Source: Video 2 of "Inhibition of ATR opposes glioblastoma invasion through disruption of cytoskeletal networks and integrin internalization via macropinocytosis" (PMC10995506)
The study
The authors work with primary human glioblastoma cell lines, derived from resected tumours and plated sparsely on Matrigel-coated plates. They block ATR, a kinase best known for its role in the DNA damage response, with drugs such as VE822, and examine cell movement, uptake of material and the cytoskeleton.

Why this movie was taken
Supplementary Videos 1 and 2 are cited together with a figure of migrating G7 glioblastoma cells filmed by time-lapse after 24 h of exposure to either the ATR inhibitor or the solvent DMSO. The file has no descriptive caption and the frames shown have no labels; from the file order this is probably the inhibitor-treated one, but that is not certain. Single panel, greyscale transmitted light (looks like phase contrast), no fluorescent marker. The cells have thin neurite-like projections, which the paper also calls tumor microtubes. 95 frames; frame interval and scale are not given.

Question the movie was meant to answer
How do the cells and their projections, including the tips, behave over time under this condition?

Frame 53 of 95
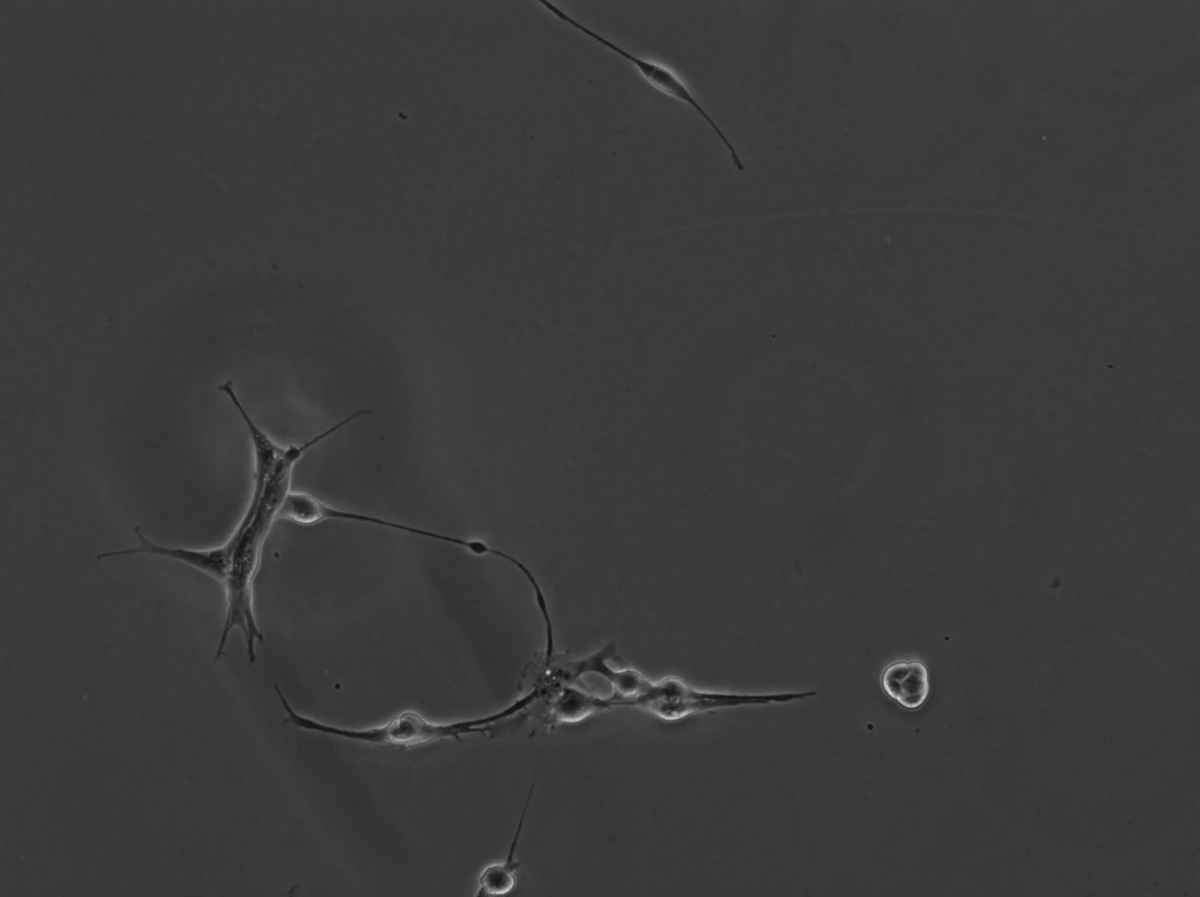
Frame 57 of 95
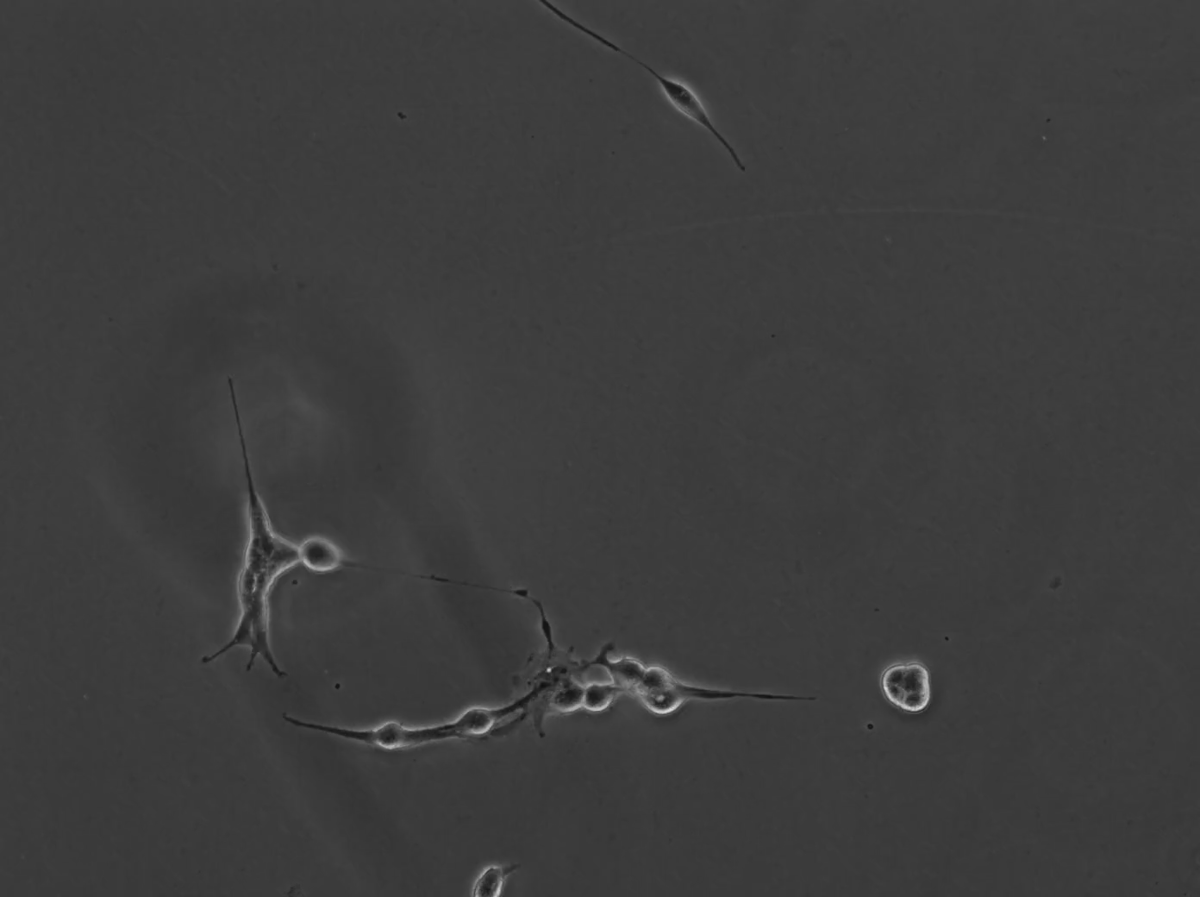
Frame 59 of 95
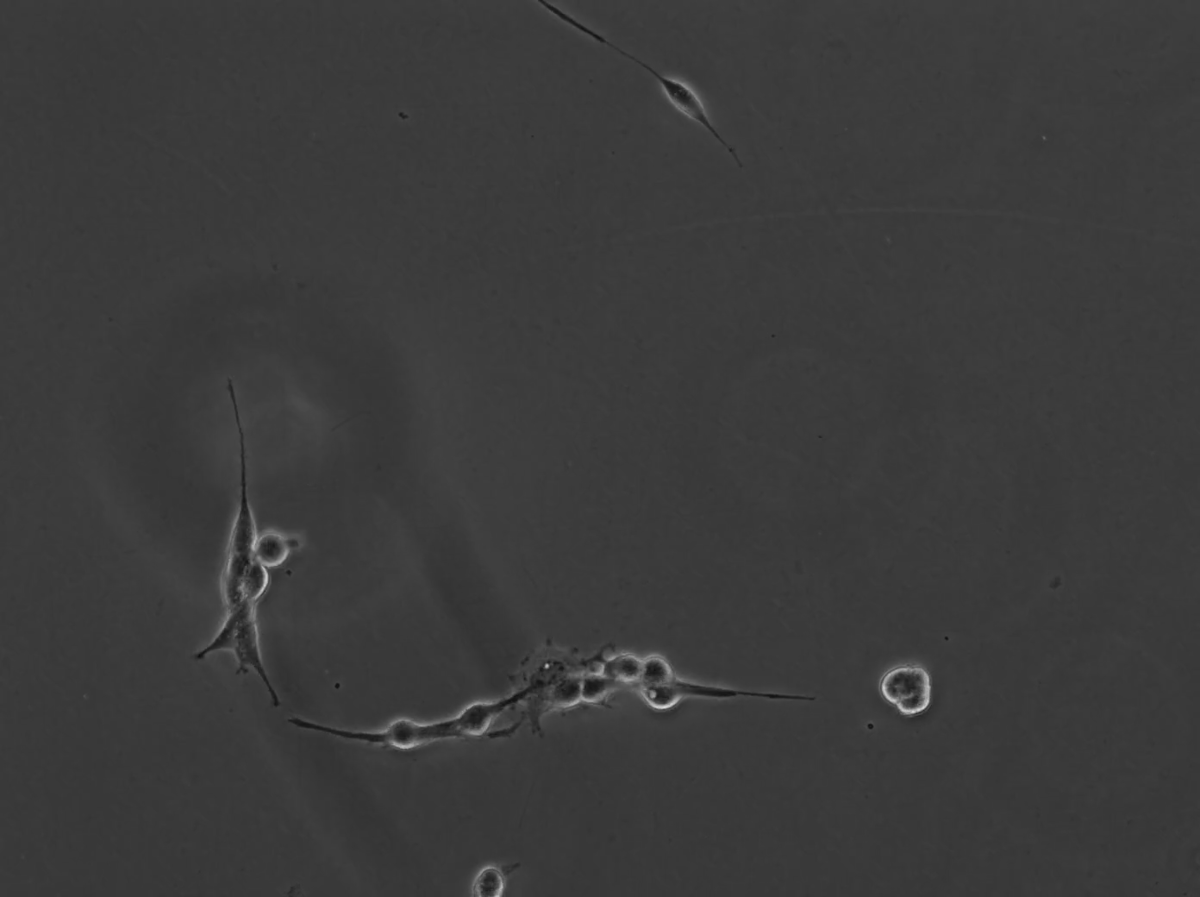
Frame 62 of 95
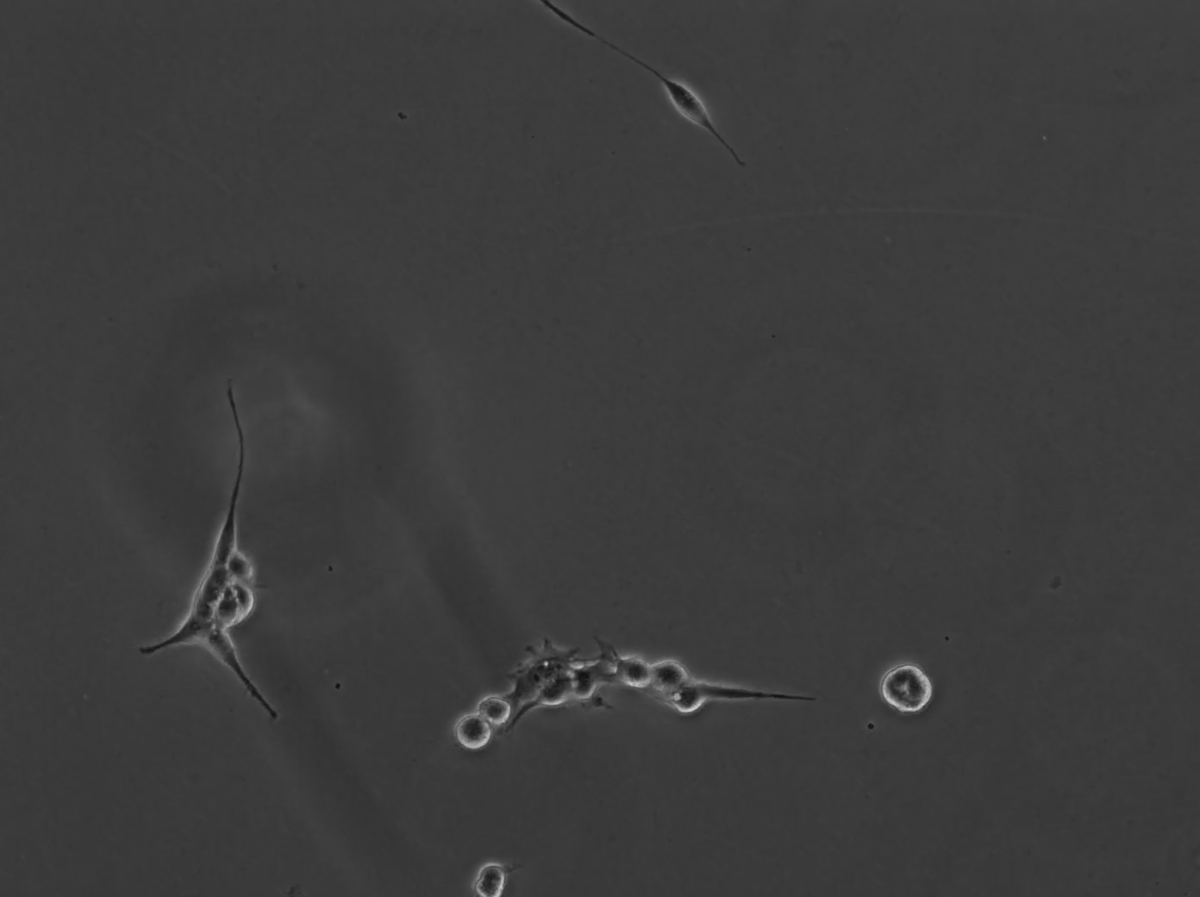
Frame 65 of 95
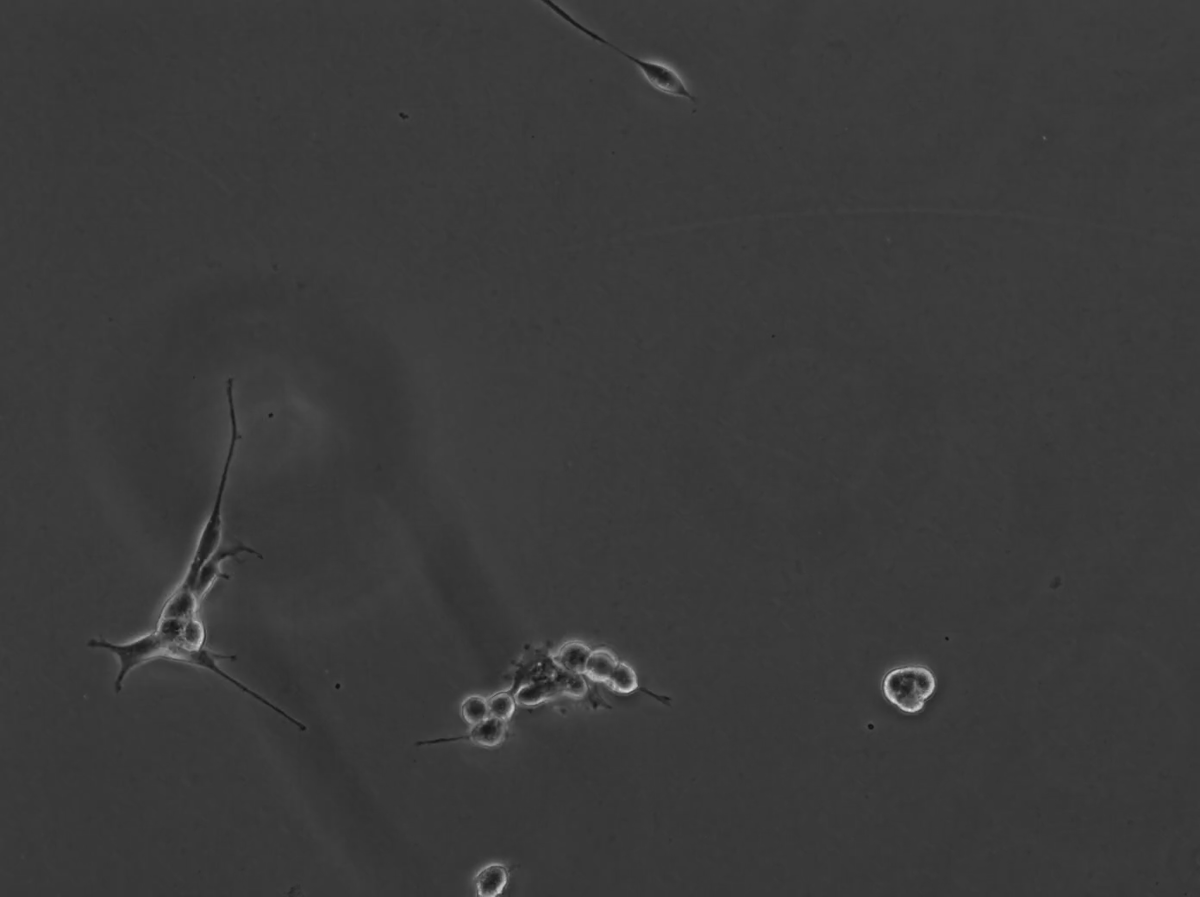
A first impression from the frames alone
A whole arm is lost as its outer cell rounds for a probable division. Seen: the arm is fully extended at frame 60. At frame 62 it is gone, with a large smooth sphere and a smaller rounded body near the hub. By frame 65 three bodies sit where there were two, and a process-bearing cell spreads from this site by frame 68. Inference: some projection collapses are mitotic rounding rather than adhesion failure, so they would inflate any measure of projection instability that ignores the cell cycle. The lower-edge cell repeats the order in frames 78-84. Known: adherent cells usually reduce adhesion and round for mitosis. The inner body also rounds, so mechanical failure could have come first.

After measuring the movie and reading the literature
A tumour-cell arm vanishes as its cell divides
In a movie of probably drug-treated brain-tumour cells, one long arm disappears within a single 15-minute frame as the cell on it rounds up and then splits in two, as several solvent-treated cells also do, so at least one arm loss here is division and not just failed adhesion.

Not testable here: chromosome state, the order of rounding and release within 15 min, and any treatment difference. What follows rests on shape and outcome in one field per condition.

Glioblastoma cells on Matrigel carry long arms. The source paper holds that blocking ATR stops the tips letting go, so arms stretch and break. One arm in the inhibitor movie is lost differently. It is extended to frame 61 and gone at 62, when its outer cell is a smooth sphere at the hub; the leftmost edge jumps from x=297 to 443 px and nothing remains on the path. At 64 the sphere is two blebbing lobes, at 65 there are three bodies, and by 67-68 a process-bearing cell spreads. Division is the natural reading. A second cell, at the lower edge, rounds and divides at 80-82, but loses only a short stub.

The solvent movie does the same: in 3 of 4 divisions followed, long processes go as the cell rounds; in the fourth, processes beside the sphere remain. So the behaviour needs no drug and is not universal. It fits known mitotic de-adhesion (PMC10104879) and process retraction in human neuroepithelium (PMC5290330).

Several results pull the other way. The soma was drawn hubwards before rounding; the inner neighbour rounded without visibly dividing; my roundness score did not rise in this crowded spot. Of four process losses followed in this movie, only this one is confidently mitotic. The lower link broke 26 frames before that cell divided, and the right arm went at 62-63 with no clear division. The fourth is the microtube in Fig 4A. Mechanical release is therefore real here and may have helped the main arm go.

The Fig 4A strip matches frames 56-59. Its cell does round as the tube fragments, and looks barred at 58, but a band test did not confirm the bar, the sphere was undivided at 59, and the tube already had a gap at 56. Mitosis of that cell is possible, not shown. The other inhibitor example, Fig S4A, is a spread cell.

The reader's wider inference, that divisions inflate a measure of projection instability, is untested: I found no such rate in the paper, only speed and length. The integrin and macropinosome data are untouched.

Verdict: a real but ordinary event, in one arm, useful mainly as a reminder to score cell-cycle stage. A chromosome marker with 2-3 min frames in both treatments would settle it.

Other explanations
1. Mechanical release first, mitosis coincident or as sensitiser (about 15% for the main arm). For: the inner cell rounds too without visibly dividing; the soma was pulled hubwards first; the opposite arm went one frame later (62-63) with no clear division. Against: the outer sphere splits two frames later. Needed test: 2-3 min frames with a chromosome marker; cannot be run here.
2. Extra body is a neighbour, not a daughter (about 4%). Against: the sphere is replaced by two lobes at 64.
3. Death with blebbing (about 1%). Against: bodies re-spread.
4. Inhibitor adhesion/fragility defect as the authors propose. Compatible with 2 non-division losses here, with the Fig 4A tube being beaded from about 44-48 and gapped at 56 before full rounding, and with the E2 inhibitor example in Fig S4A being a spread, non-rounded cell. Not excluded.
5. Splice or jump: rejected.

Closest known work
PMC5290330 (opened) is nearest: 40/40 human neuroepithelial cells retract the basal process at mitosis, and daughters regrow it; radial glia keep theirs. Same: process lost at rounding, regrown after. Differs: normal neural progenitors, no drug.
PMC6503361 (opened): glioma stem cells pause and squeeze before division in slices. Same cell type; no arm collapse described in the passages read.
PMC10104879 (opened): mitotic cells lower matrix adhesion, tested on Matrigel. General mechanism.
PMC9106588 (abstract only): CDK1-cyclin B1 drives adhesion disassembly at mitotic entry.
Left as new: only the specific example in G7 glioblastoma cells, plus the caution about one published panel. Two microtube searches found no such report; titles and abstracts only.

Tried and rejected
Plate-like bar in the Fig 4A sphere: band test non-discriminating; earlier claim that a body is added at 59-60 withdrawn. Drug-specific retraction speed or fragmentation: dropped. Re-use of the old arm track: new process lies about 15 px lower. Debris on the arm path: none above control. Automatic body counts merged touching cells; halo roundness fails on touching cells. Universal loss of processes at division: rejected by S1 frames 30-35. Mitotic fraction by treatment: not computed, one field each.

